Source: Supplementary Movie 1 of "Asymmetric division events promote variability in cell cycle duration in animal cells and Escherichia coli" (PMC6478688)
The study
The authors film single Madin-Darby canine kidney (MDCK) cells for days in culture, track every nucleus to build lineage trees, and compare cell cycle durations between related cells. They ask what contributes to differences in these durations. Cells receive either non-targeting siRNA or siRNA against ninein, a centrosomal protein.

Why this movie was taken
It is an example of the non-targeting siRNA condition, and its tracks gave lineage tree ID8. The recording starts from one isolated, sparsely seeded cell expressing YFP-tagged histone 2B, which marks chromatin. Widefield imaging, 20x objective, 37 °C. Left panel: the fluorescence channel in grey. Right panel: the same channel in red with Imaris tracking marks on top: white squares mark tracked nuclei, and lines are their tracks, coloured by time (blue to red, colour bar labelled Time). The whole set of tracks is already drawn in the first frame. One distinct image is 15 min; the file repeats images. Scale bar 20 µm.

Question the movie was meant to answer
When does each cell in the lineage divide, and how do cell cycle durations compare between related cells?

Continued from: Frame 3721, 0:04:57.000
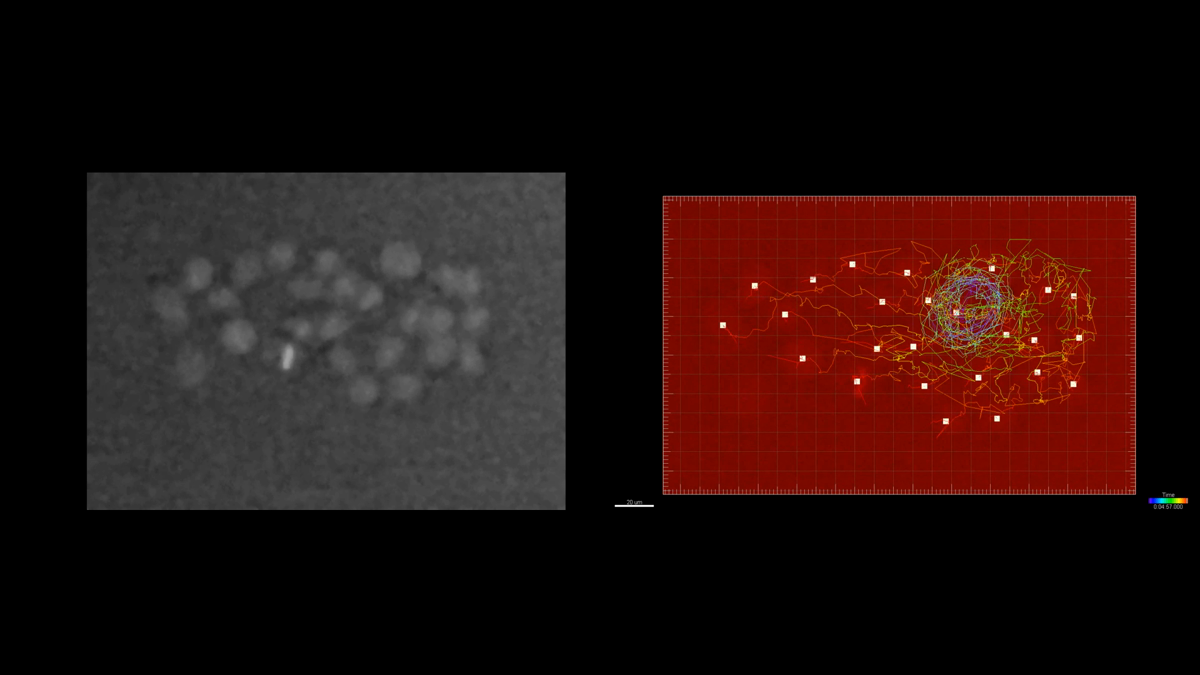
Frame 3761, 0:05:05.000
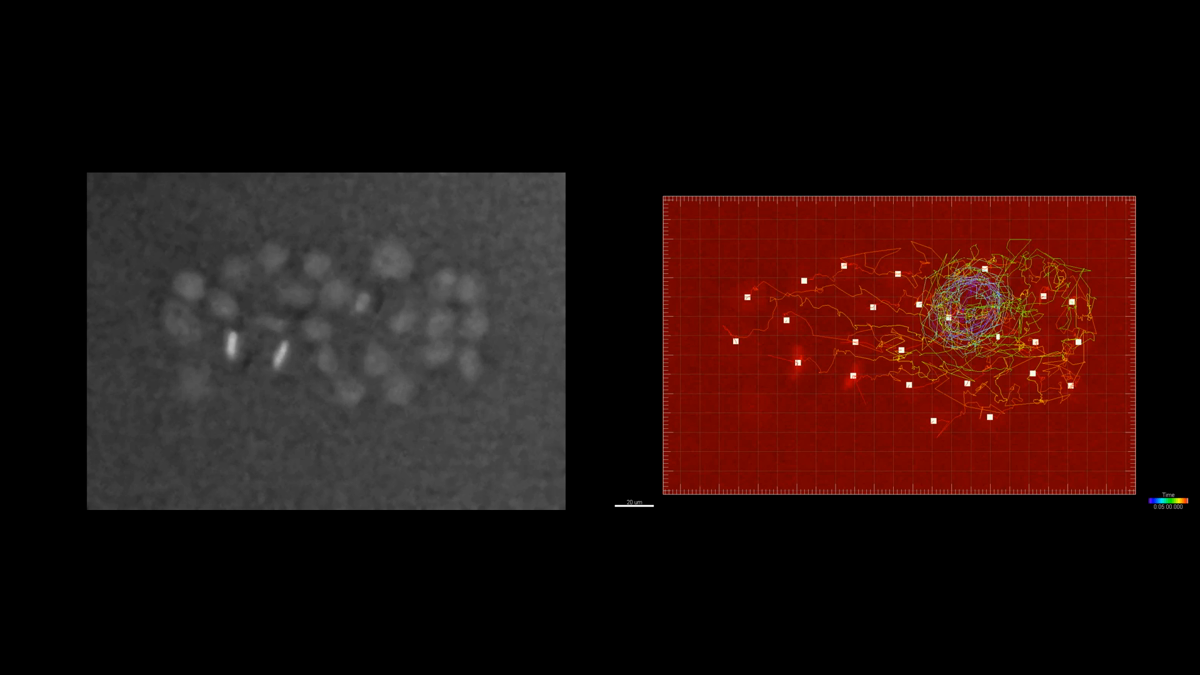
A second cell, beside the one already in metaphase, enters mitosis and builds its own plate. Its broad nucleus first becomes a bright ring with a dimmer centre, then an irregular mass, then a sharp bar about 15 µm long. The ring fits prometaphase, when chromosomes often surround the forming spindle, although its unlabelled microtubules can't be seen.

The on-screen clock reads 5:00, so this takes roughly 45 min if one clock second is one image. The first plate lasts that whole time, tilting and bending slightly, so its spindle probably still shifts while late chromosomes attach; neither cell reaches anaphase. Followed back image by image, the two cells are sisters born together near 3:32. Both cycles have thus reached about 22 h, and after that long the sisters enter mitosis only about 30 min apart. Shared inheritance or a shared neighbourhood could keep them in step, whereas other sister pairs here have drifted apart by hours.

Last, a nucleus near the clone's upper middle becomes smaller and brighter. It is a daughter of the long-delayed metaphase and is only 3 h old, so a new mitosis is unlikely; early pyknosis or local squeezing fits better, but one image cannot decide. The leading cell falls back about 10 µm while followers edge forward, so advance pauses.

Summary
Each cell replicates its chromatin, condenses it into a plate and splits it between two daughters, while crawling and probable cell contacts keep the relatives together. The on-screen clock counts images, so one clock second is 15 min and the movie spans about 75 h. The founder divided at 0:15. Its two daughters stayed paired and orbited each other with repeated reversals, then divided at 1:16 and 1:28. Four cells rearranged into a ring, turned clockwise and divided at 2:10, 2:17, 2:23 and 2:24. The eight spread out by 3:02 and gave sixteen between 3:07 and 3:32. Thus early divisions came in loose waves, separated by interphase. The clone then lengthened toward one side, probably lost a cell at 3:54, and became clearly asynchronous. By the end there were 25 nuclei: ten generation-four cells had divided, three were still in interphase and two neighbouring sisters were in metaphase. Nuclei became smaller and dimmer overall, although display scaling, bleaching and histone dilution could explain the dimming.

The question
Largely. The founder's daughters give the clearest comparison: about 15.25 and 18.25 h, so sisters can differ by 3 h. Their four daughters took about 13.5 and 15.25 h in one branch and 13.75 and 14 h in the other, so the mothers' gap did not obviously carry over to cousins. Generation three took about 12.25–18 h, with sister pairs at 14.25 and 18 h, and 14 and 17 h. Generation four ranged from about 14.25 to 24 h, with one cell still undivided after 27 h. Sister pairs there include 17 and 17.75 h, 14.25 and 17.75 h, 18.5 and 24 h, and two sisters entering mitosis together at about 21 h. Sisters can therefore be nearly synchronous or hours apart, and spread grew with generation. Division times are good to about one image; parentage is less sure where nuclei overlapped, near 1:31 and 2:24–2:33, and the Imaris tree should settle it. One control lineage cannot identify causes or test ninein.

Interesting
1. The pair rotated, reversed, then ran counterclockwise for about 580°, and four cells later turned together clockwise through their own divisions. Rotation direction may therefore follow resettable crawling polarity, not fixed handedness; freely growing T84 epithelial colonies also turn either way equally often (PMC9943890). I am sure of the reversals, less of the cause. Imaging E-cadherin and a Rac reporter, then blocking each, would test this.

2. From about 3:40 the clone extended mainly at one end while the other held, and dividing cells appeared first at the trailing end. A few leader cells may pull followers, and density may influence cycle timing, or relatives may simply stay together. The spread is clear; the link to timing is a guess. Ablating leaders, or confining clones on micropatterns while tracking a FUCCI cycle reporter, would separate these.

3. Some metaphases lasted far longer than the usual 15–30 min: about 2 h in one generation-three cell (3:14–3:22) and about 2.5 h in one generation-four cell (4:38–4:48). A probable daughter of the first shrank and detached after 8 h; a daughter of the second shrank in the last image. Delayed mitosis can trigger p53-dependent arrest or death of daughters in other cells (PMC4946878), but two cases may be coincidence, and phototoxicity could cause both delay and loss. The plates are clear; the link is a guess. Faster imaging with tubulin and p53 reporters, with reduced illumination as a control, would test it.

